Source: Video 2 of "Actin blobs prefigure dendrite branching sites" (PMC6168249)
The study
The authors image F-actin in living Drosophila larvae, in the dendrites of class IV dendritic arborization (da) sensory neurons, and ask how actin is organised in dendritic shafts and how it relates to changes in dendrite shape.

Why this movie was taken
It is part of the basic description of F-actin in dendrites of otherwise normal neurons, with no mutant or knockdown. ppk-GAL4 drives the F-actin probe LifeAct (green, brighter where there is more F-actin) in class IV da neurons. The study also labels dendrites with CD4-tdTomato, but only green is visible in the frames supplied. Larvae were generally early third instar (about 72 h after egg laying), mounted alive and imaged by confocal microscopy. Single panel. The printed clock runs from 0.00 to 3.11 min; whether this is decimal minutes or minutes and seconds is not stated. A red scale bar is drawn without a printed length. The direction of the cell body is not marked.

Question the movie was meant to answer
How is F-actin distributed along a dendrite, and does that distribution change over a few minutes, and if so how?

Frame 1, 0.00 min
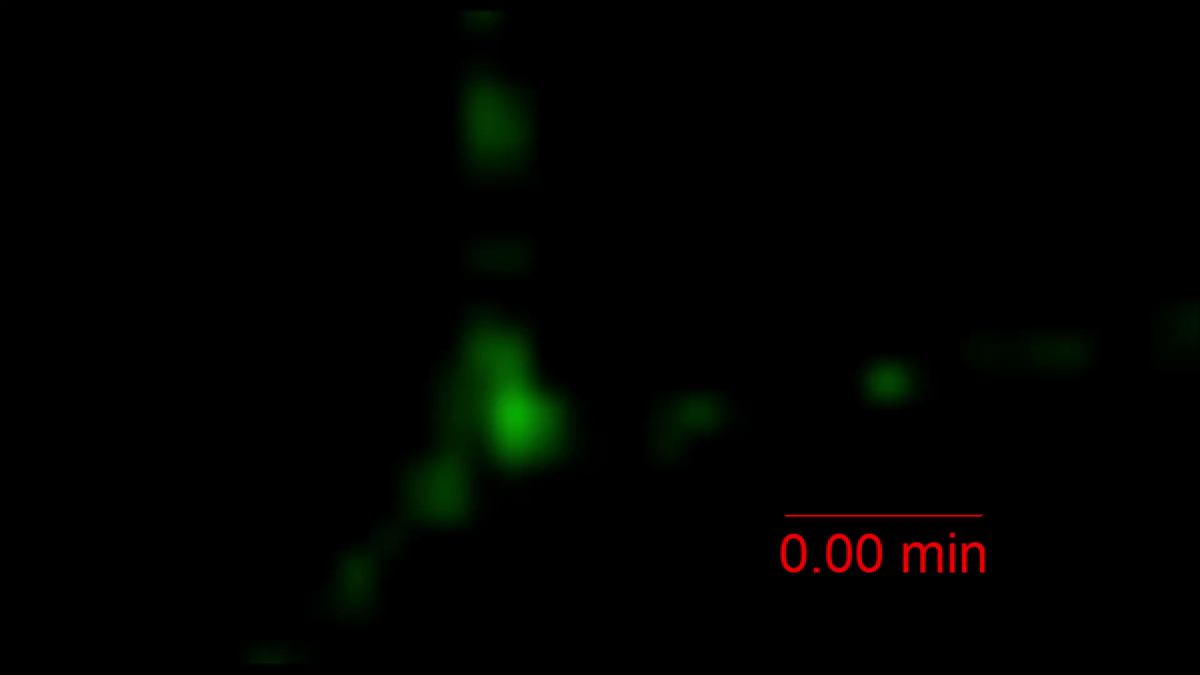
A class IV da neuron spreads a highly branched dendritic arbor beneath the larval epidermis, where it detects noxious stimuli. Microtubules run through its main shafts as stable support and transport tracks, whereas actin filaments, which can assemble and disassemble within seconds to minutes, are known to drive the growth and retraction of fine terminal branches and the budding of new ones. How F-actin is arranged within the shafts themselves is less obvious, and this movie asks whether its pattern there is fixed or remodelled over about three minutes in an unperturbed neuron.

At the start, F-actin is unevenly distributed. The dendrite appears to fork here into three arms, and LifeAct is most concentrated at the junction, with a dense core and a weaker extension into one arm. Along each arm F-actin forms separate patches divided by stretches with little or no detectable signal; the thinnest-looking arm carries one compact spot among faint ones. The dendrite presumably continues through these gaps, but without the membrane marker I can't confirm that, and low display brightness may hide sparse filaments. The junction enrichment could reflect local actin assembly, perhaps at a site primed for branching, or simply more cytoplasm where the arms meet. One frame cannot separate these; changes over time at constant shape would favour actin turnover or transport.

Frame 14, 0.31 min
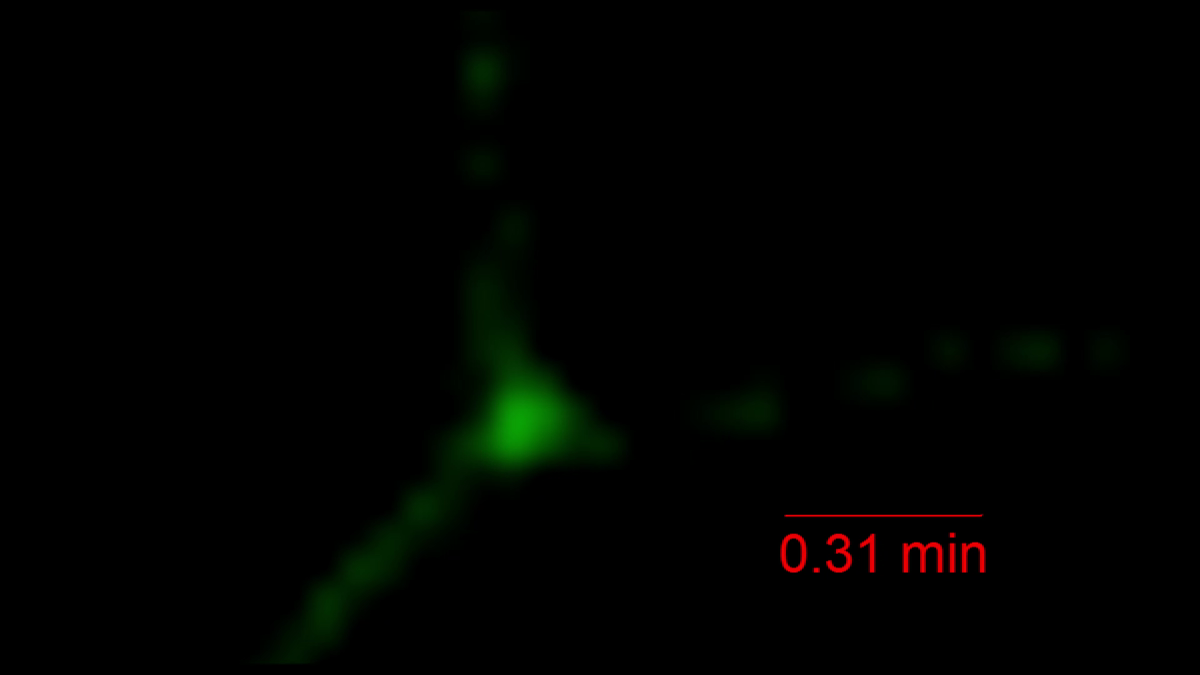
F-actin in the shafts is being redistributed within about 19 s, if the clock is in decimal minutes, while the fork itself keeps its layout. The junction holds its dense F-actin core in place, but the actin around it now tapers into all three arms, including a short new extension toward the thinnest one. The arm that carried a large separate patch has lost most of it and keeps only faint spots and a thin strand, and the thinnest arm's compact spot has dimmed. The third arm has done the opposite, its separate patches giving way to a nearly continuous, beaded line.

Gains in one arm alongside losses in another argue against bleaching alone. Filaments are probably disassembling at some sites and assembling at others, though patches could also have slid along the shaft; a single time step cannot tell these apart, and a slight focal tilt could mimic part of it. The persistent core suggests a longer-lived actin pool at the junction, or simply more cytoplasm there.

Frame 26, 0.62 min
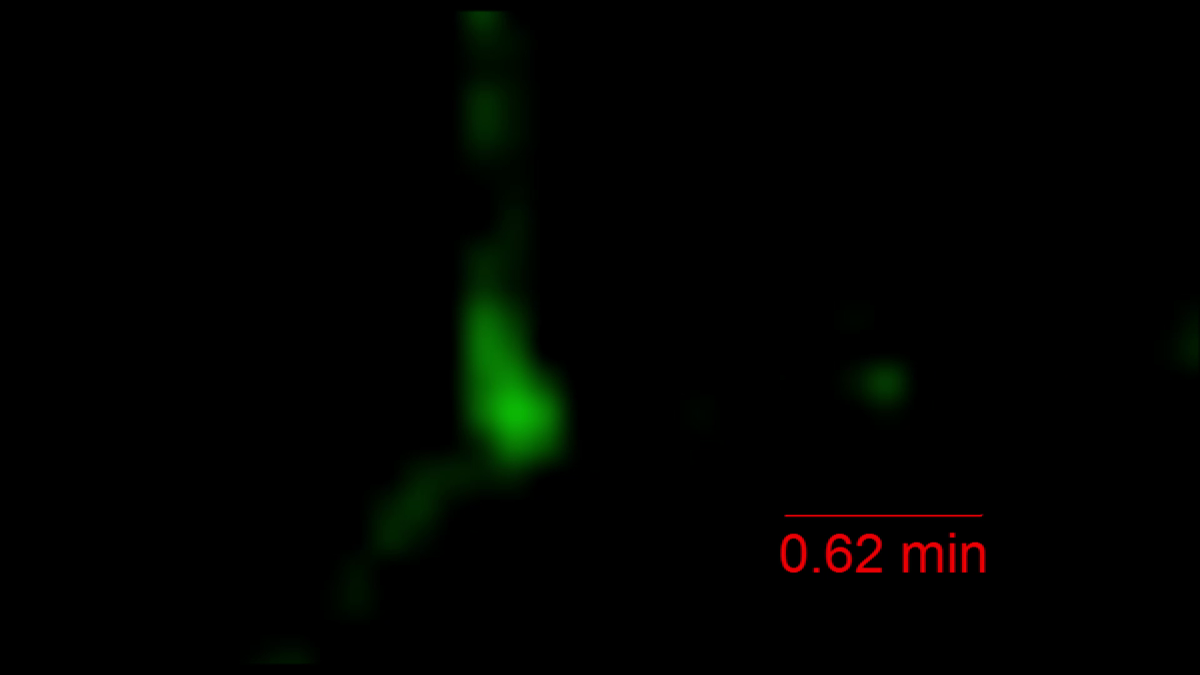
The dendrite now builds up F-actin mainly from the junction into one arm, while the other two lose it. The arm that had kept only a thin strand beside the fork now holds a thick F-actin column continuous with the core, fading into separate patches farther out. The short extension toward the thinnest arm has disappeared, and that arm's row of faint spots has given way mainly to one compact, brighter spot. The third arm's beaded line has dimmed and broken into patches again.

These reversals suggest that F-actin enrichment in the shaft is transient and can shift between arms. The column could reflect new polymerisation along the strand already there, or filaments spreading out from the junction; its continuity with the core fits both. The core is at least as bright as before, which argues against bleaching, though focal tilt remains possible. The 0.62 reading shows that the clock is in decimal minutes, so each step takes about 19 s.

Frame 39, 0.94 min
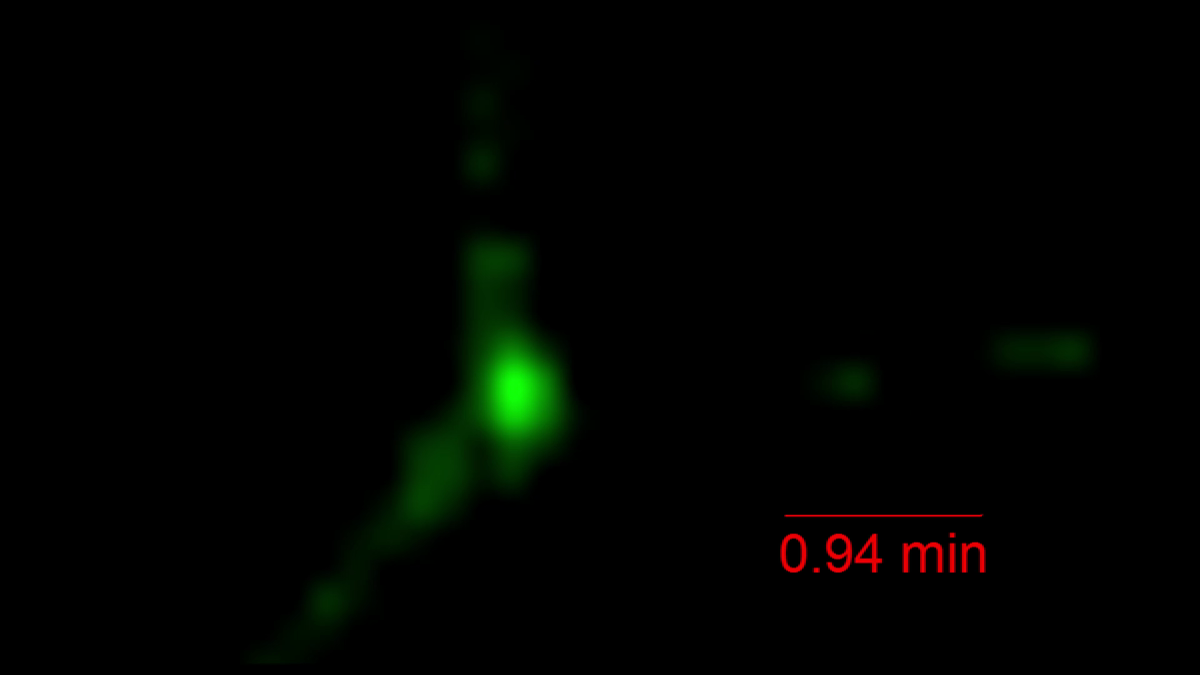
The dendrite now packs the F-actin beside the fork into a denser core, while the column next to it largely disperses within about 19 s. The core becomes brighter and more compact, with a faint stub on the side away from the column, and its peak lies about a tenth of a scale-bar length farther along the column's arm. The column fades to a weak strand ending in a modest patch, and patches farther along that arm also dim. The third arm refills into a beaded line with a broad patch near the fork, so its F-actin has now risen, fallen and risen again.

The summed signal of core and column stays about the same, so the column's filaments were probably drawn together with the core, although disassembly balanced by new assembly would look alike; the brightest part reaches the display maximum, so some gain may be hidden. The fork's layout does not obviously change, which makes extra cytoplasm alone a weaker explanation. The small shift of the peak could be the start of a displacement, but one step is close to the resolution of the recording. In the thinnest arm, a dimmer spot lies slightly nearer the fork and a short stretch appears farther out; whether the spot moved or was replaced is unclear. The stub need not be a new branch, since the membrane is not visible, and a focus shift could contribute to the core's sharpening.

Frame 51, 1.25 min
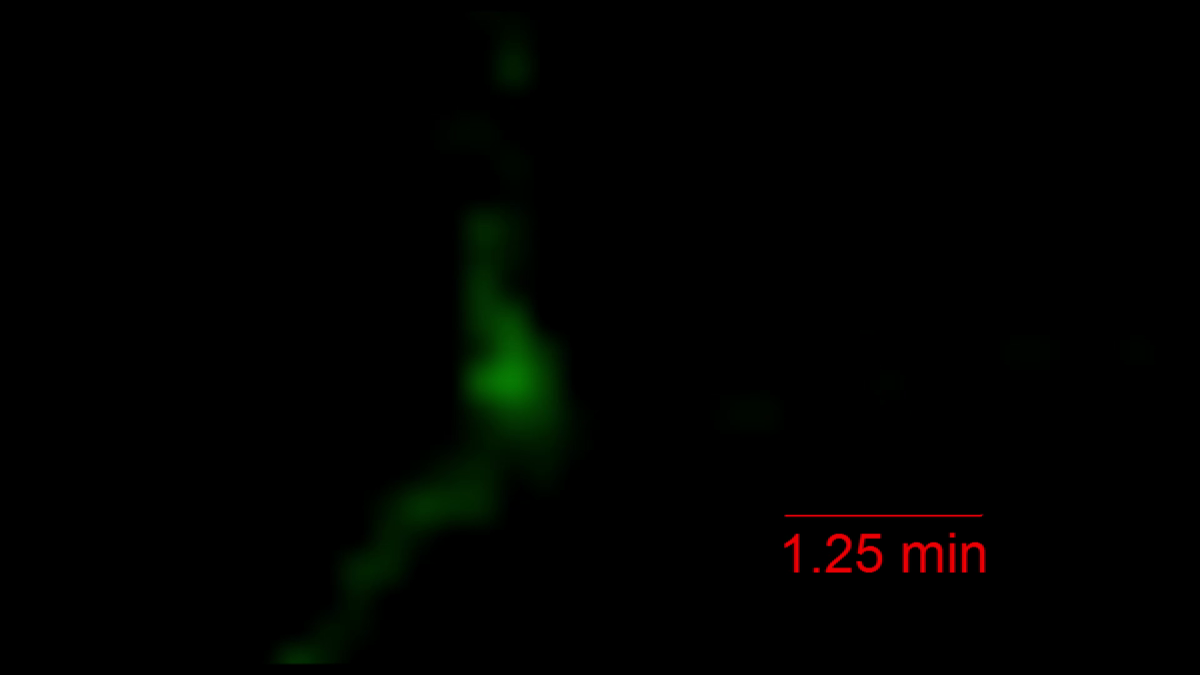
The main F-actin mass loses about half its signal within about 19 s and withdraws from the fork side: the compact core becomes a dimmer, broader wedge tapering into the arm that earlier held the column. Its front stays where it was while its rear recedes, and F-actin at the fork falls by more than half, so the brightest zone continues to shift along that arm. My earlier idea of a longer-lived pool at the junction needs qualifying, because the pool there thins out much as those in the arms do. The stub has faded into a diffuse skirt, so it was probably a passing accumulation, not a stable new branch.

The third arm keeps a continuous F-actin line holding about as much signal as before, its broad patch now drawn out lengthwise and its peaks flattened. The thinnest arm loses nearly all detectable signal. Net disassembly is probable in the core, but its simultaneous dimming with the thinnest arm could also come from a focus shift or tilt, and bleaching may contribute. The third arm's unchanged total, the core's one-sided retreat and a patch appearing farther out along the former column's arm speak for real rearrangement as well.

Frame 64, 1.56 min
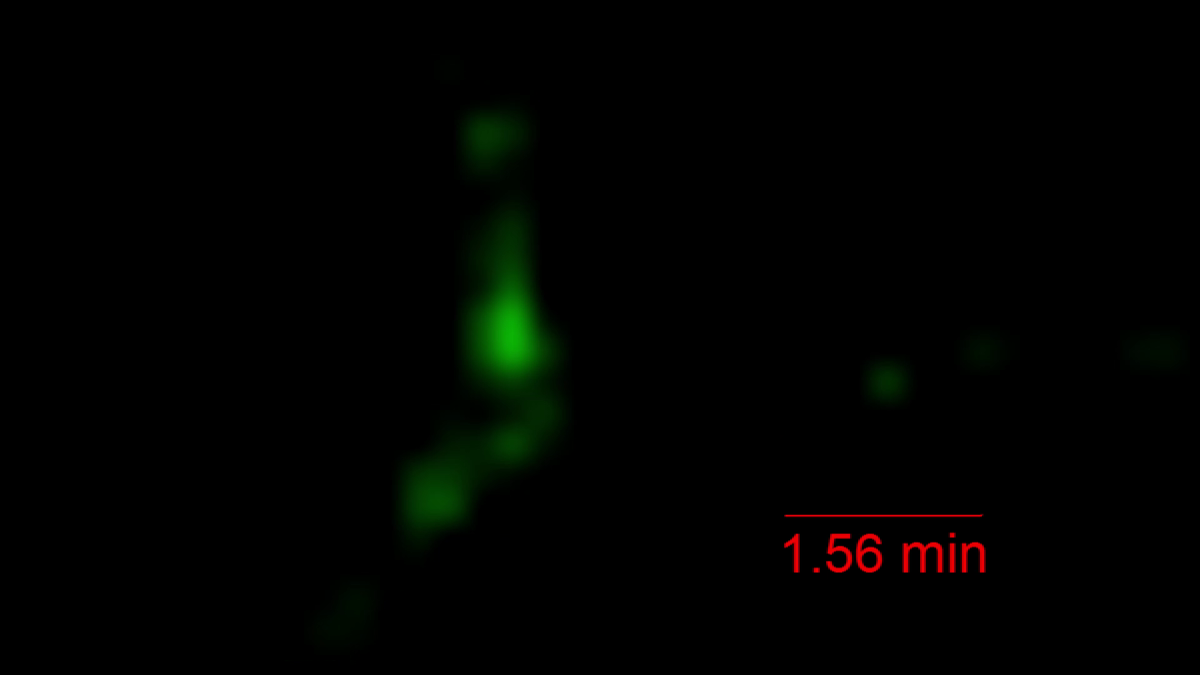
The main F-actin patch moves clear of the fork within about 19 s: its peak lies about a fifth of a scale-bar length farther along the former column's arm, the largest step so far. It also becomes a brighter core, elongated along that arm. Its summed signal rises much less than its peak, so the recovery is mainly packing of F-actin into a smaller space, with only modest net gain. A spot in the thinnest arm returns at the same position, so drift of the whole field does not explain the shift; the enriched zone itself is mobile. That return also shows that bleaching did not cause the thinnest arm's earlier dimming, although a focus change could have affected both sites.

The third arm's F-actin line now breaks into a broad, brighter patch and a smaller one nearer the fork, joined to the core by a weak curved strand, while its outer stretch fades. In the former column's arm, a patch appears where signal was barely detectable, as the patches on either side of it disappear or thin. Filaments may have slid together, or new assembly may have accompanied disassembly nearby; these frames cannot separate the two. A uniform focus change would not produce such neighbouring gains and losses.

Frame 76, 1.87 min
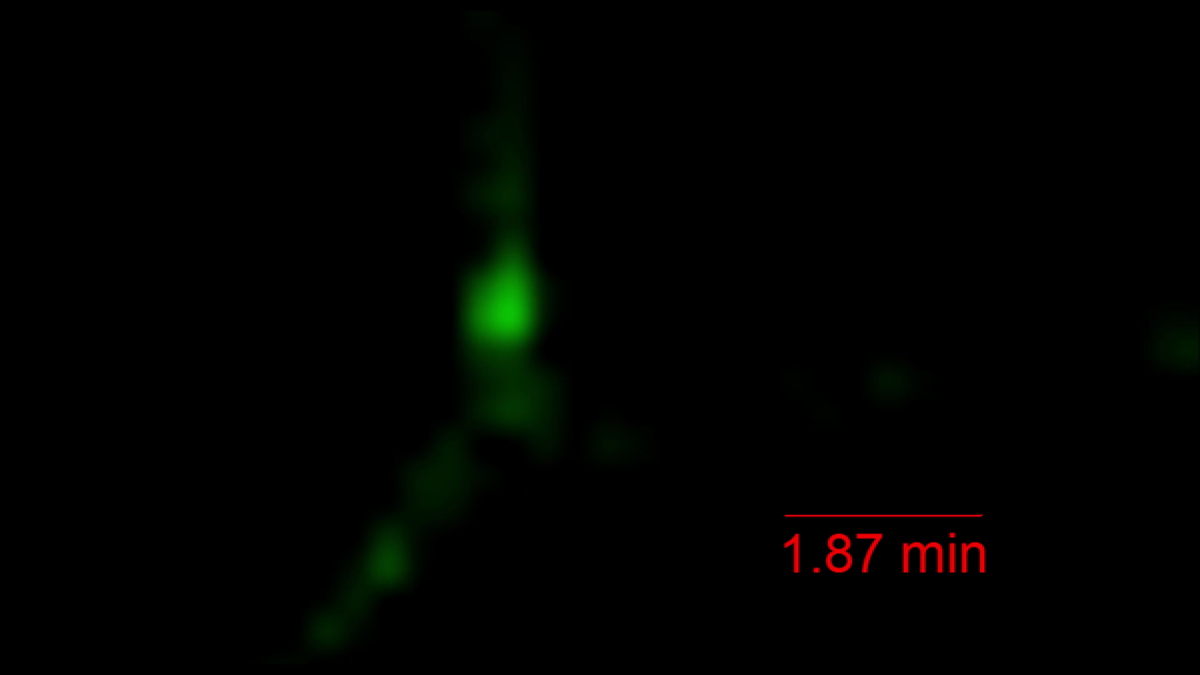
The F-actin patch moves on along the former column's arm, by about another 0.15 scale-bar length in 19 s, while becoming brighter and more compact. Its peak has now gone the same way in each step since the column began to disperse, and in this step its summed signal stays nearly constant. That favours a coherent mass of filaments moving along the shaft, although assembly at the leading side balanced by disassembly behind would look the same. The thinnest arm's spot stays in place while dimming, so the whole neuron has not simply drifted. The patch leaves a weak, broad F-actin zone nearer the fork and now lies in the base of one arm, off the branch point; extra cytoplasm at the fork explains it even less well.

In the third arm, the broad patch fades as compact spots brighten farther from the fork, consistent with outward spread or new assembly there. The former column's arm swaps its separate patch for a faint strand, so patches and more continuous F-actin still interconvert within about 19 s.

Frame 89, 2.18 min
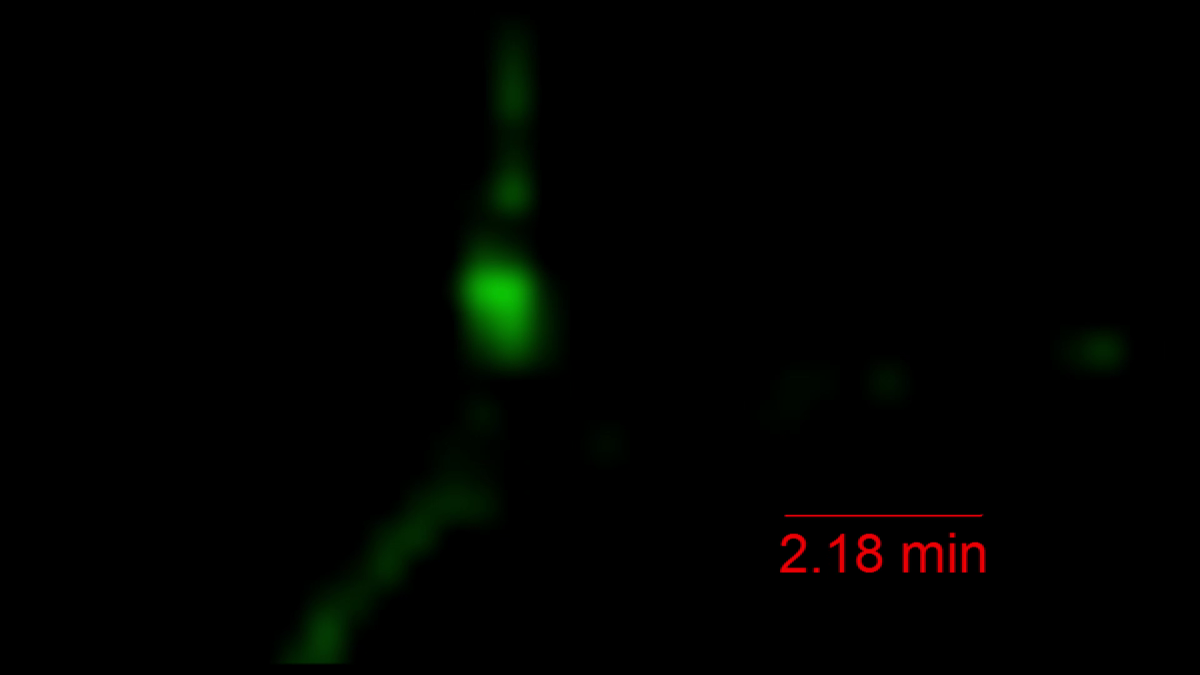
The F-actin patch becomes isolated at the base of the former column's arm and keeps moving in its interior. Its front and rear edges stay almost where they were, but its brightest part advances by about a tenth of a scale-bar length into the leading half, close to the average pace so far. Its summed signal changes little, so filaments are probably being shifted or rebuilt toward the front inside a nearly fixed outline, rather than the whole mass stepping forward this time. The weak zone behind it has vanished, leaving a nearly empty gap at the fork; those filaments either joined the patch or disassembled. Ahead of it, a compact patch and an elongated one replace the faint strand.

The third arm does the reverse, its spots giving way to a nearly continuous line that stops short of the main patch. That arm now holds about 40% more F-actin than 19 s earlier, and its brightest part lies farther from the fork than before, consistent with continued outward spread or with new assembly there. Opposite conversions in neighbouring arms fit locally controlled assembly and disassembly better than one focus change. In the thinnest arm, the inner spots stay in place while a more distant patch now lies nearer the fork, either moved inward or replaced; one 19 s step cannot say which.

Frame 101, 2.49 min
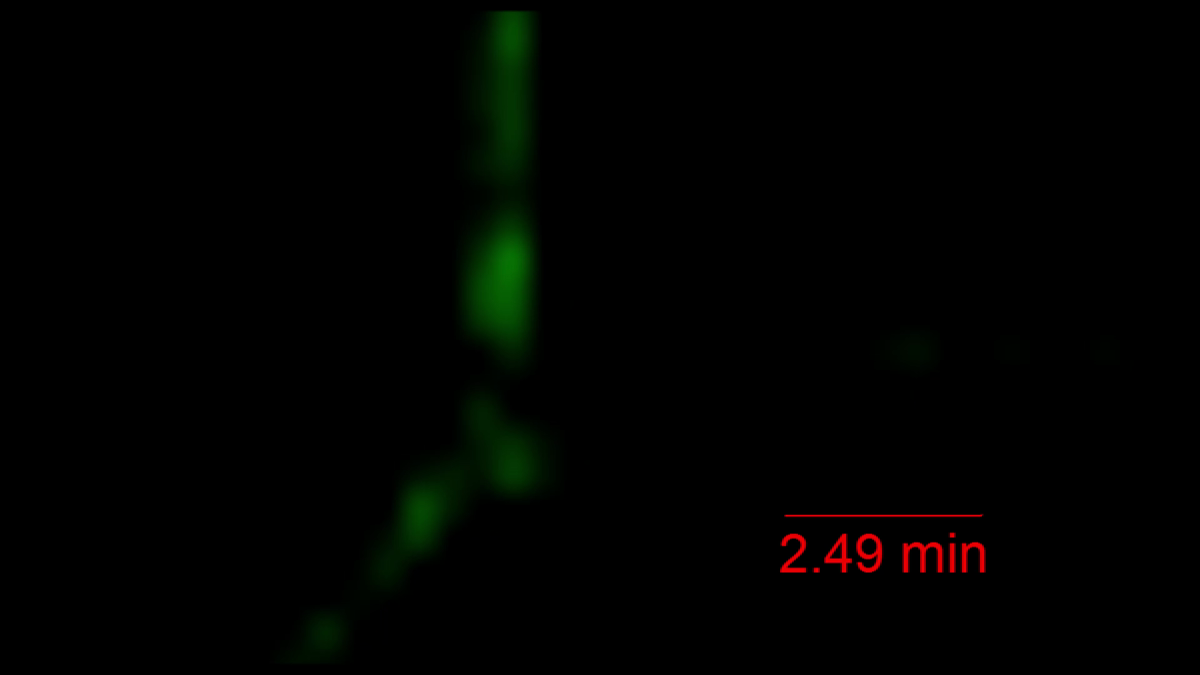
The dendrite now disperses its main F-actin patch and builds filaments on both sides of it. Over about 19 s the patch loses a little under half of its summed signal and stretches along its arm, so spreading alone does not account for its dimming. Its peak and front move farther from the fork, by somewhat more than a tenth of a scale-bar length, while a dim rear trails behind, which fits uneven turnover within the advancing patch better than transport of an intact mass. Ahead of it, the compact patch is lost as a separate spot, and the elongated patch becomes a longer, brighter column.

The nearly empty fork regains a patch and a short strand. A dark gap separates them from the main patch, so new local assembly is likely, though sparse filaments could cross the gap undetected. The fork therefore remains a site where F-actin can re-form after clearing.

The third arm's line breaks into spots again, and the thinnest arm loses most of its signal, including its inner spots. That arm also nearly vanished the last time the core dimmed, so a shared focus change may add to both losses; gains at the fork and ahead of the patch argue against bleaching or a uniform focus change alone.

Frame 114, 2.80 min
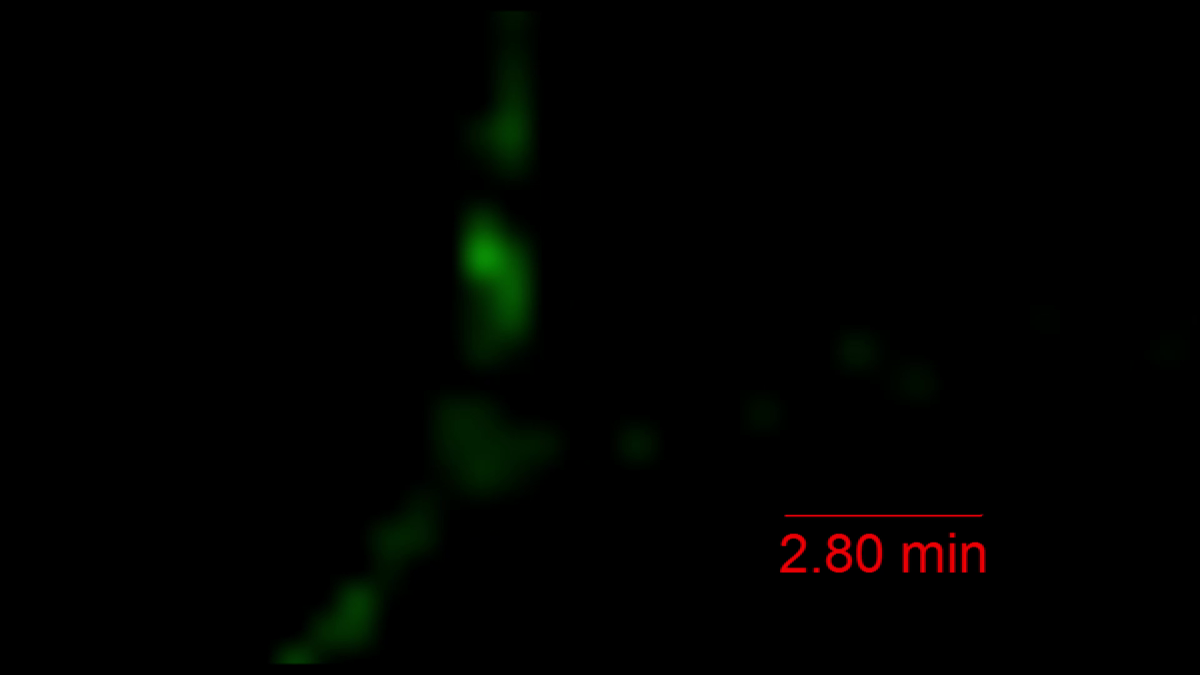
The F-actin core condenses again, but within the stretch of shaft it already occupied. Its peak brightens modestly and switches to the other side of the shaft without moving farther along it, leaving a curved tail toward the fork. The sideways switch inside a nearly unchanged outline fits filaments being rebuilt locally better than an intact mass travelling along the arm, though rotation or a slight tilt of the dendrite could contribute.

Ahead of the core, the long column shrinks to a patch at its near end plus a faint strand. At the fork, the patch and short strand merge into one broader, dimmer pool that tapers toward the thinnest arm. That arm, almost empty 19 s earlier, regains a row of weak spots, including one close to the fork; these could be new assembly or spread from the pool. The third arm's F-actin fades near the fork and strengthens farther out, consistent with outward movement or replacement.

